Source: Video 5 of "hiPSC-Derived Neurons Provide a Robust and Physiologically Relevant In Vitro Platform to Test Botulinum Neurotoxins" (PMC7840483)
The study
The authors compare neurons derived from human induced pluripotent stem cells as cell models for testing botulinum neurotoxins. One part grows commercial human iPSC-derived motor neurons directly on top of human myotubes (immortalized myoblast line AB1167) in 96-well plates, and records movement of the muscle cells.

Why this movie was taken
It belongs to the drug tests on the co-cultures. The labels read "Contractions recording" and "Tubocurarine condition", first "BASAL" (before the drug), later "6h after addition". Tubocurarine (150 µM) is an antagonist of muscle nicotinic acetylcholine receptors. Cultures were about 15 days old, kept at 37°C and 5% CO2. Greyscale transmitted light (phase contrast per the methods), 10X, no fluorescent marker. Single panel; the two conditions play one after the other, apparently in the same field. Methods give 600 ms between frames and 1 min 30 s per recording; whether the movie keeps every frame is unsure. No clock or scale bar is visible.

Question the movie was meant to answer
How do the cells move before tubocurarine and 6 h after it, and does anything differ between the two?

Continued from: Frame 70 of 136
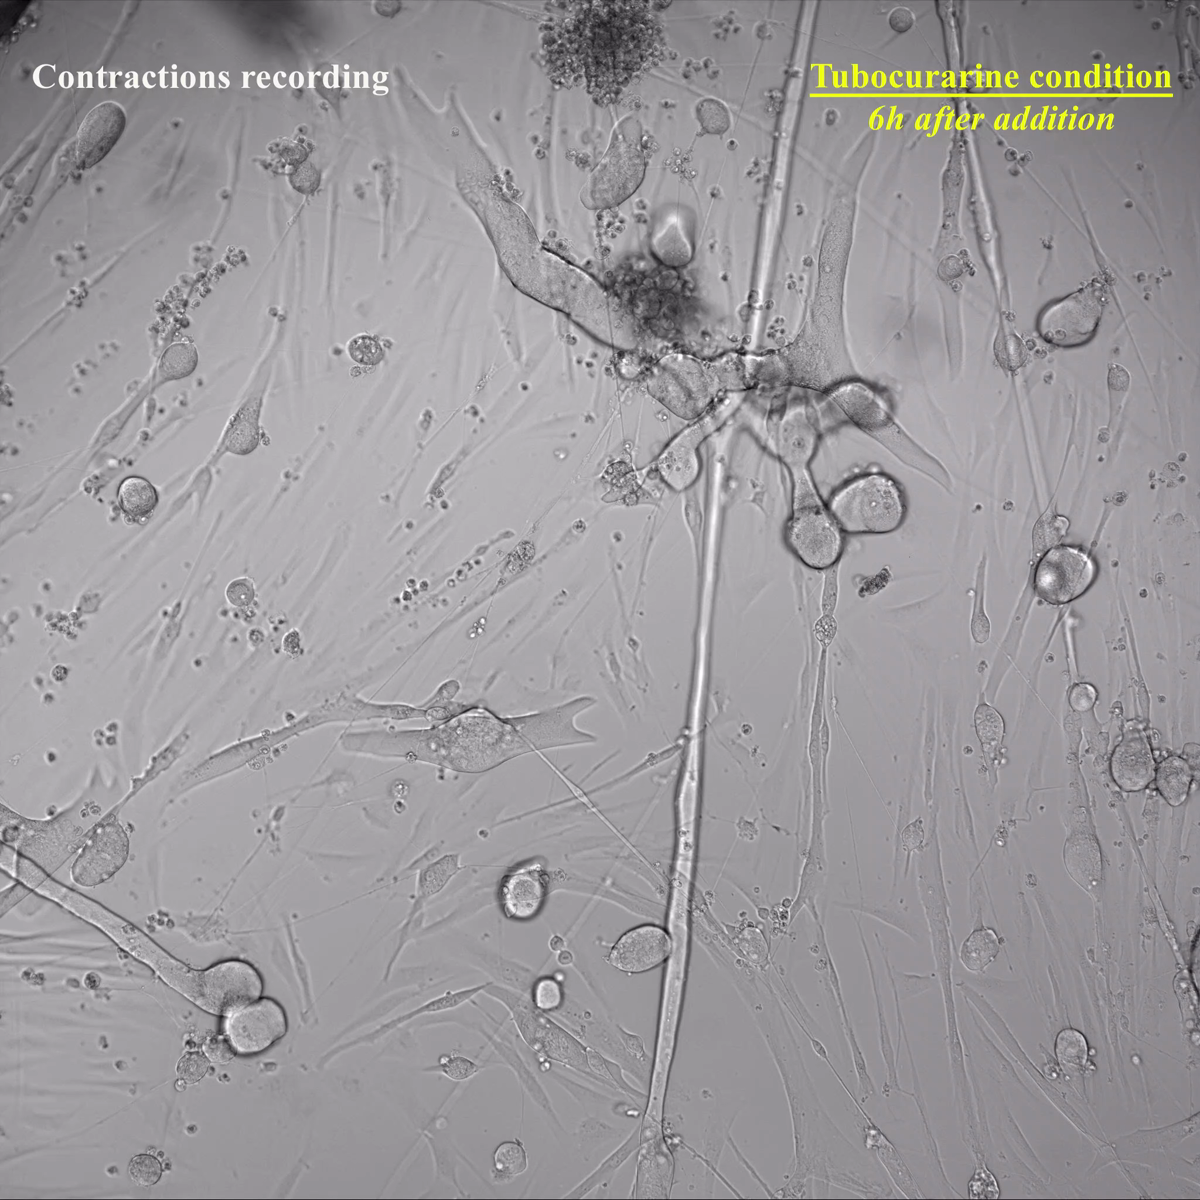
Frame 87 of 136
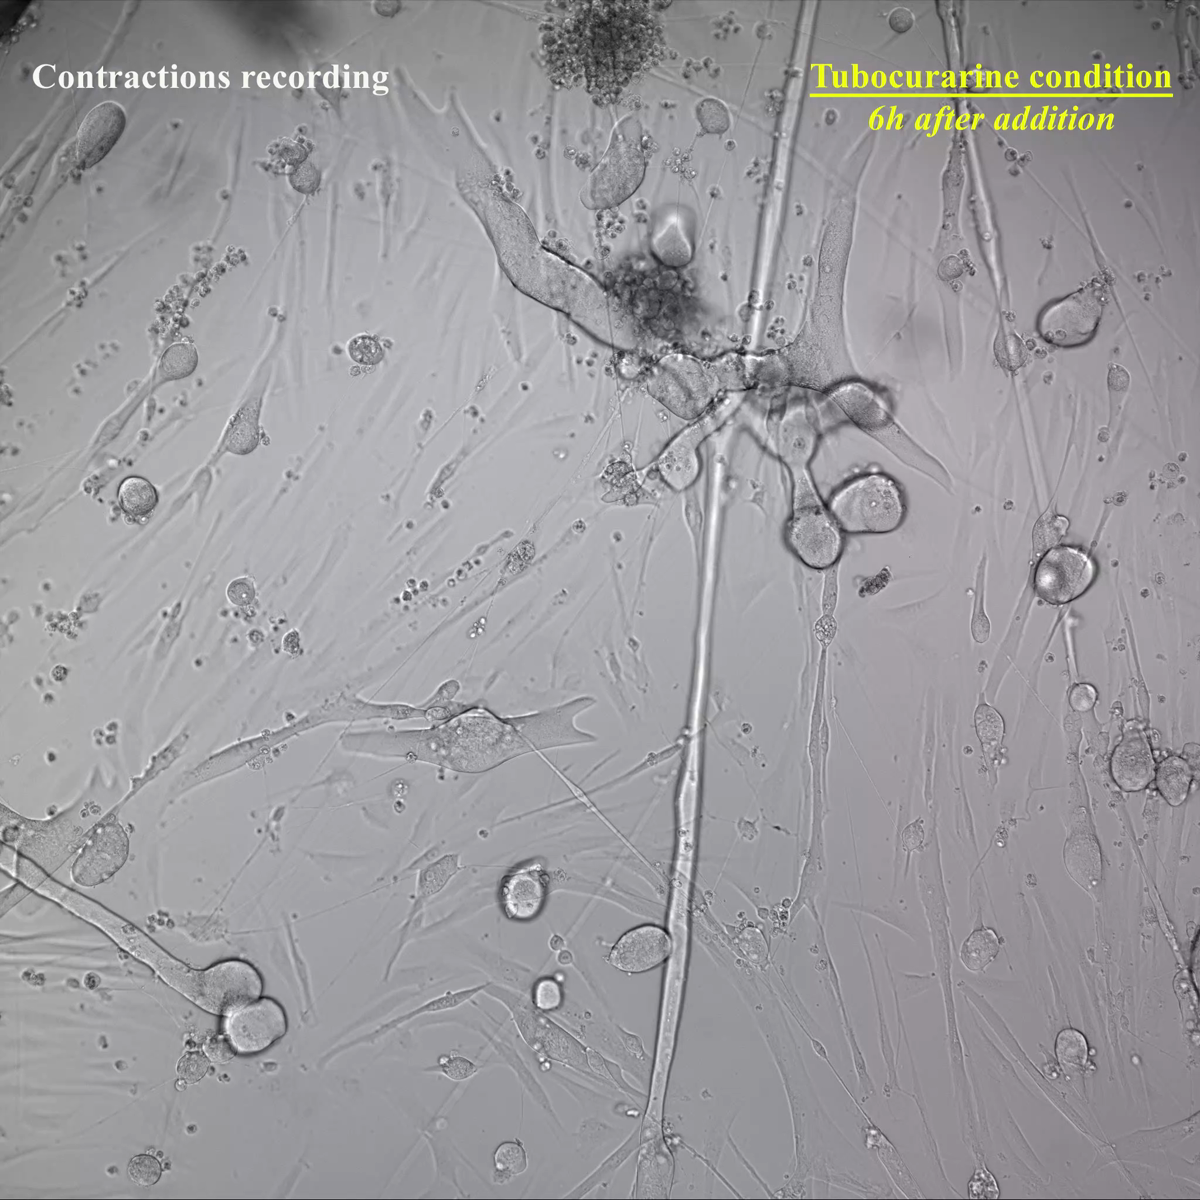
The muscle is at rest in tubocurarine: the hub, the long central myotube and the shortened myotubes keep their positions through this first stretch of the treated recording. The central myotube swung visibly with every baseline contraction, so its stillness is the most direct comparison. The retracted ends are also useful indicators, because a lobe that has lost its anchor should be easily displaced if its myotube shortened, yet none bobs or draws in. The retraction of the previous six hours is therefore either finished or too slow to see here.

Tubocurarine should suppress nerve-driven twitching: 150 µM stopped contraction in the same kind of co-culture (PMC8647380). It would not prevent contractions arising within the muscle, so the quiet suggests little such activity at this time. The quiet so far, about 10 s at 600 ms, is still shorter than the longest interval between baseline contractions, so a chance pause remains possible. Damaged muscle, or loss of the branch that contracted, would also fit.

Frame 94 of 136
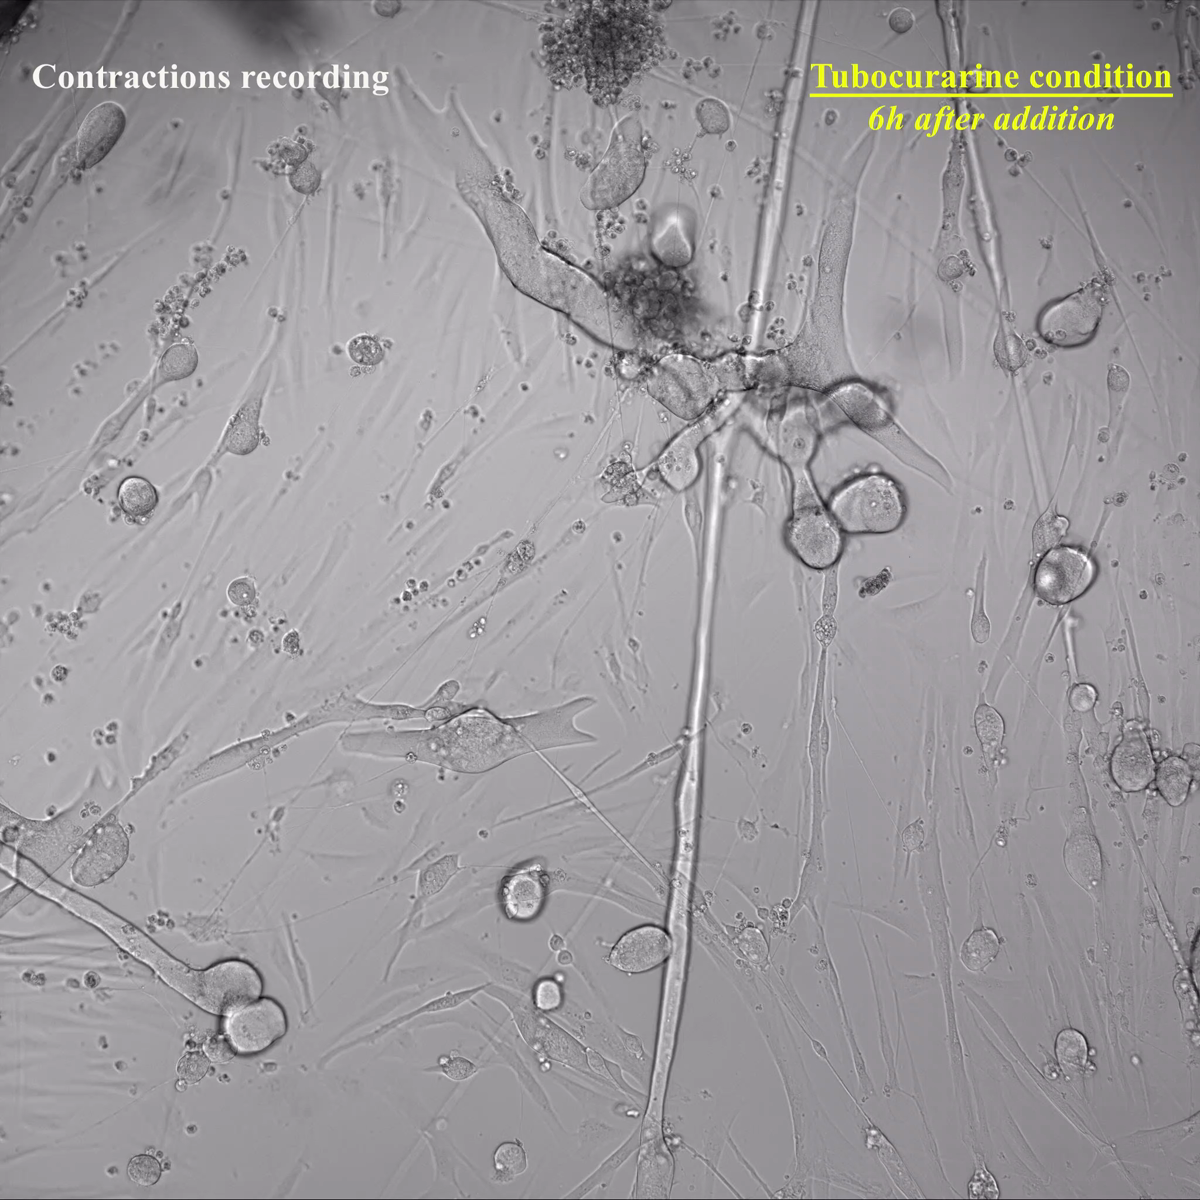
The muscle stays at rest in tubocurarine: the hub, the taut central myotube and the retracted lobes keep their positions, and the slender, teardrop-ended cells beside the network neither shorten nor swing on their thin attachments. The treated quiet has now lasted 25 frames, about 15 s at 600 ms, longer than the 12 s that separated the two most widely spaced baseline contractions. The rhythm seen before the drug has therefore stopped or become much rarer.

The retracted ends also keep smooth, steady outlines, with no new blebbing or rounding, so the muscle shows no acute collapse here. That does not exclude slower toxicity, nor show that these myotubes can still contract. Block of the nicotinic receptors is the simplest reading, because it would silence nerve-driven twitches and leave the myotubes stretched between their anchors.

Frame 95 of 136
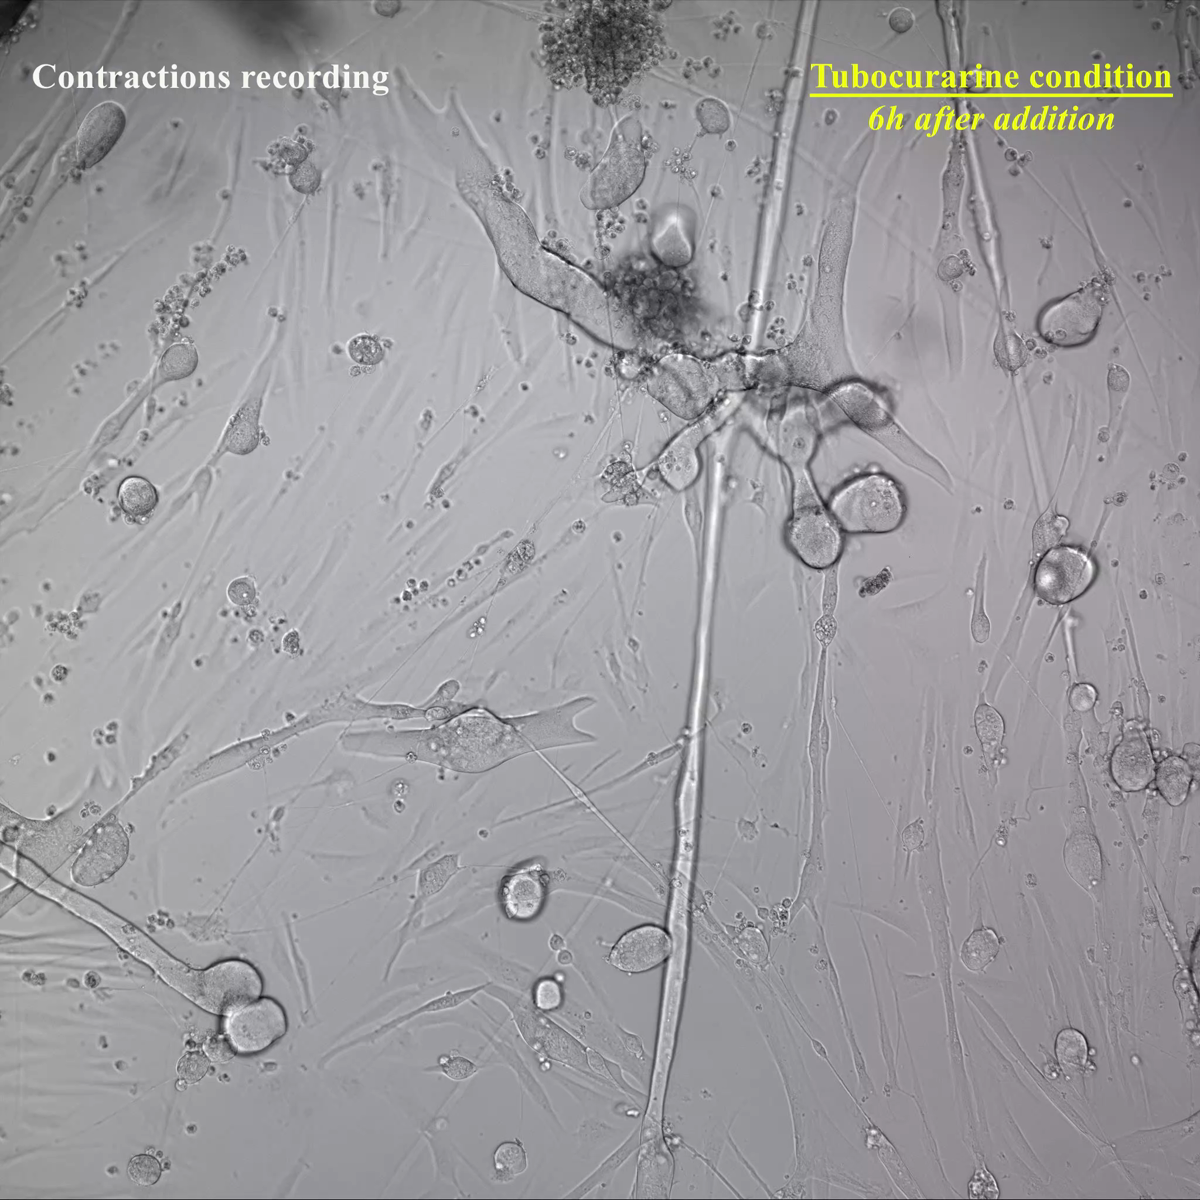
The muscle remains at rest across this single step in tubocurarine. The teardrop-shaped cells beside the network, probably partly retracted muscle cells, keep both their swollen ends and thin tails in place, and the hub, the taut central myotube and the free lobes hold theirs. The slight difference between the two moments is shared by every cell and by the background, so it is a small shift of the whole image and not a pull by muscle.

One step can exclude only a shortening still visible at one of the two sampled moments. It extends by one frame a quiet that is already longer than any baseline pause, which is compatible with acetylcholine being blocked at the receptor.

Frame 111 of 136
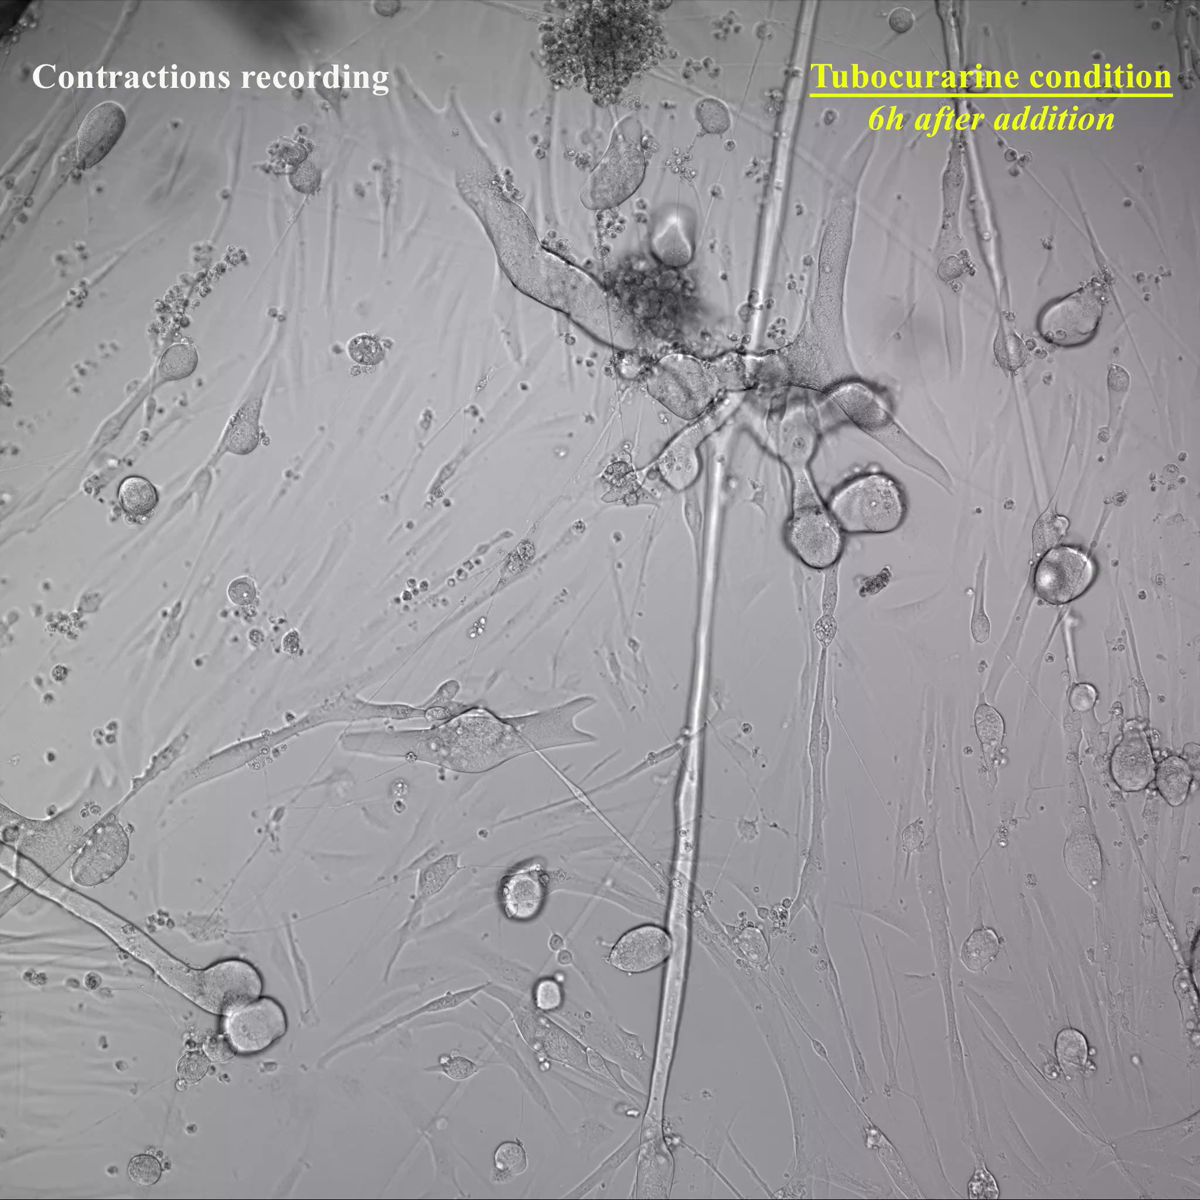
The muscle stays at rest in tubocurarine through this stretch. The hub, the taut central myotube and the free lobes hold their positions relative to one another, as do the thin, flat cells beneath and the small cell cluster joined to the hub by fine threads. Those threads, probably neurites or thin muscle processes, would transmit even a modest pull from the hub, and they neither slacken nor tighten. Retraction has not visibly resumed, so the remaining anchors are bearing the standing tension.

The treated recording now covers about 42 frames, or some 25 s if the 600 ms spacing was kept, without visible contraction. Over the same number of frames the baseline held five contractions. A change this large is unlikely to be a chance pause, and nicotinic block would produce it. The quiet also shows that the muscle is not generating strong twitches of its own. Poorly contractile muscle, or loss of the retracted oblique branch, remains an alternative.

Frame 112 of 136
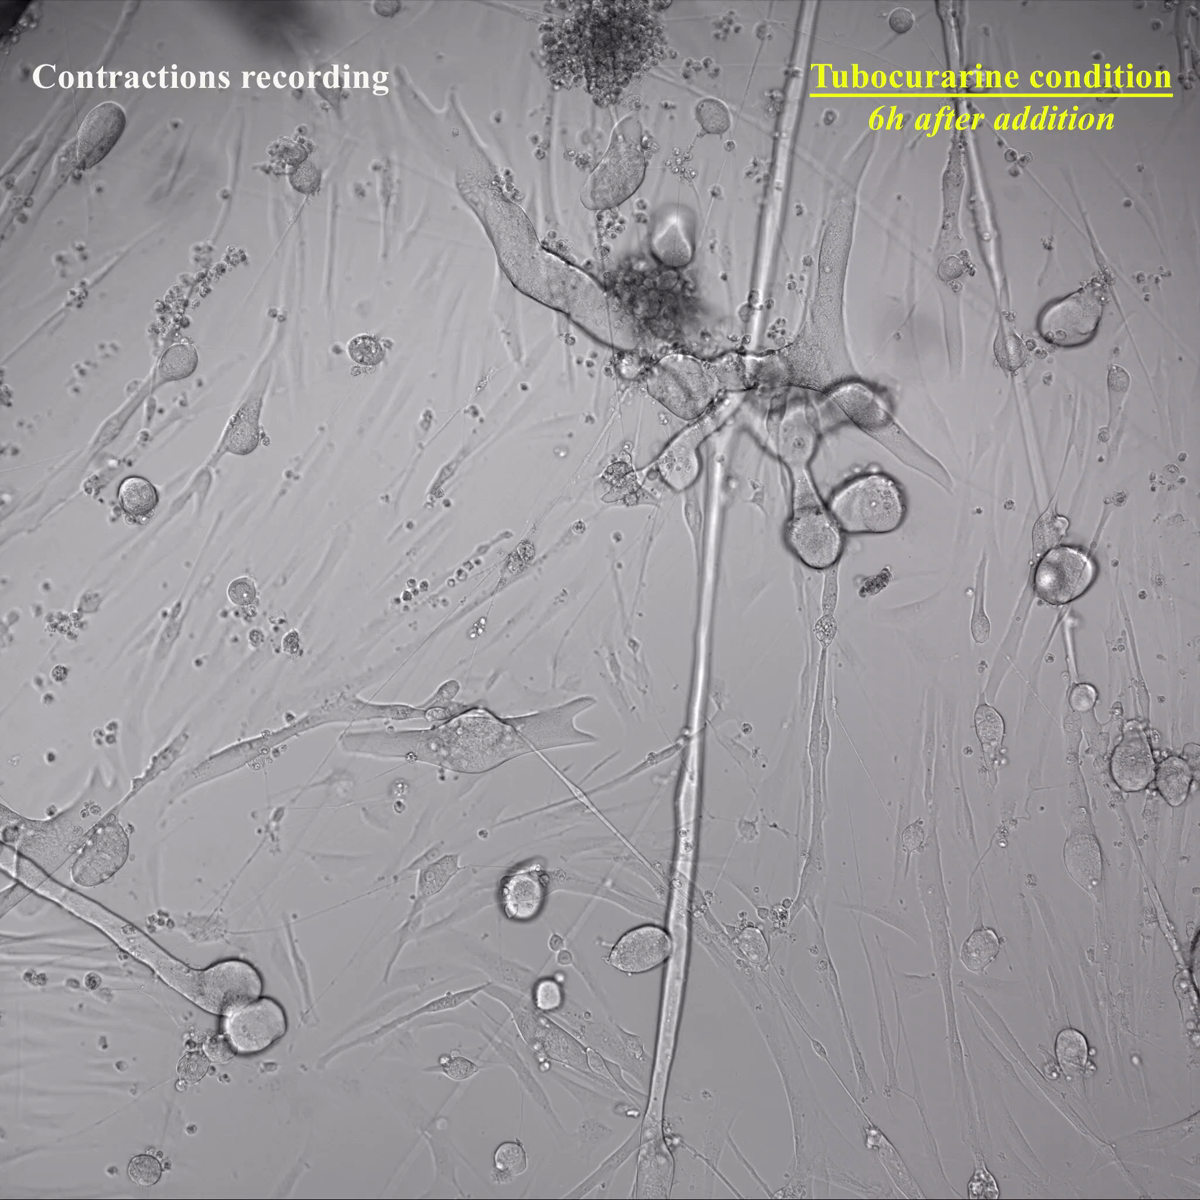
The muscle stays at rest across this single step in tubocurarine. The teardrop-shaped cells beside the network, their thin tails and the round cell next to them keep their places, as do the hub, its free lobes and the taut central myotube. The flat cells beneath look slightly crisper and the whole image shifts minutely, with no cell moving relative to its neighbours, so this should not be read as contraction.

The swollen teardrop ends neither round up further nor spread back along their tails. If these are partly retracted muscle cells, as I guessed, their remaining attachments are holding. Re-spreading would probably need minutes to hours, so its absence over one step says nothing about recovery. One step adds little about receptor block beyond prolonging the quiet.

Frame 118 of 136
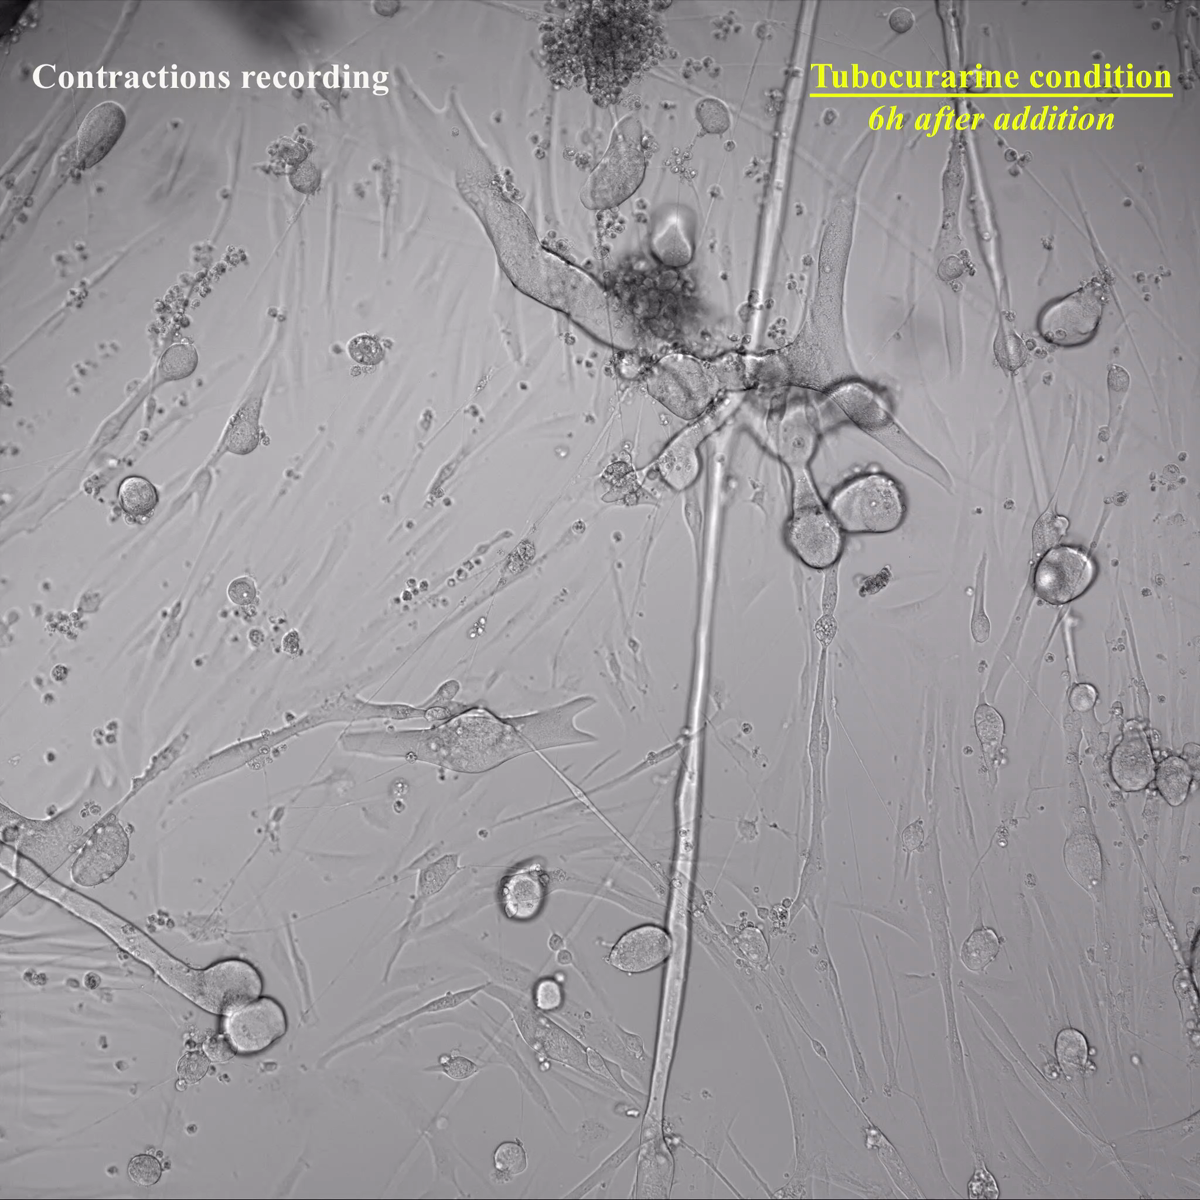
The muscle stays at rest in tubocurarine through these six steps. The hub, its retracted lobes and the taut central myotube hold their positions at every recorded moment, and so does the slender myotube beyond the hub with its swollen, partly detached cells. That second myotube has no visible link to the hub, so the quiet spans mechanically separate muscle cells. Only a blurred shadow beside the hub shifts slightly. It is probably loose material floating above the cells, since no cell moves with it.

With no frame skipped, any shortening lasting longer than one frame interval should have shown here, including the slow contractions of several seconds that the baseline contained. Isolated twitches that relax between frames remain possible. Blocked nicotinic receptors would leave the myotubes this quiet, and the contrast with the active baseline favours that reading over neurons that were silent all along.

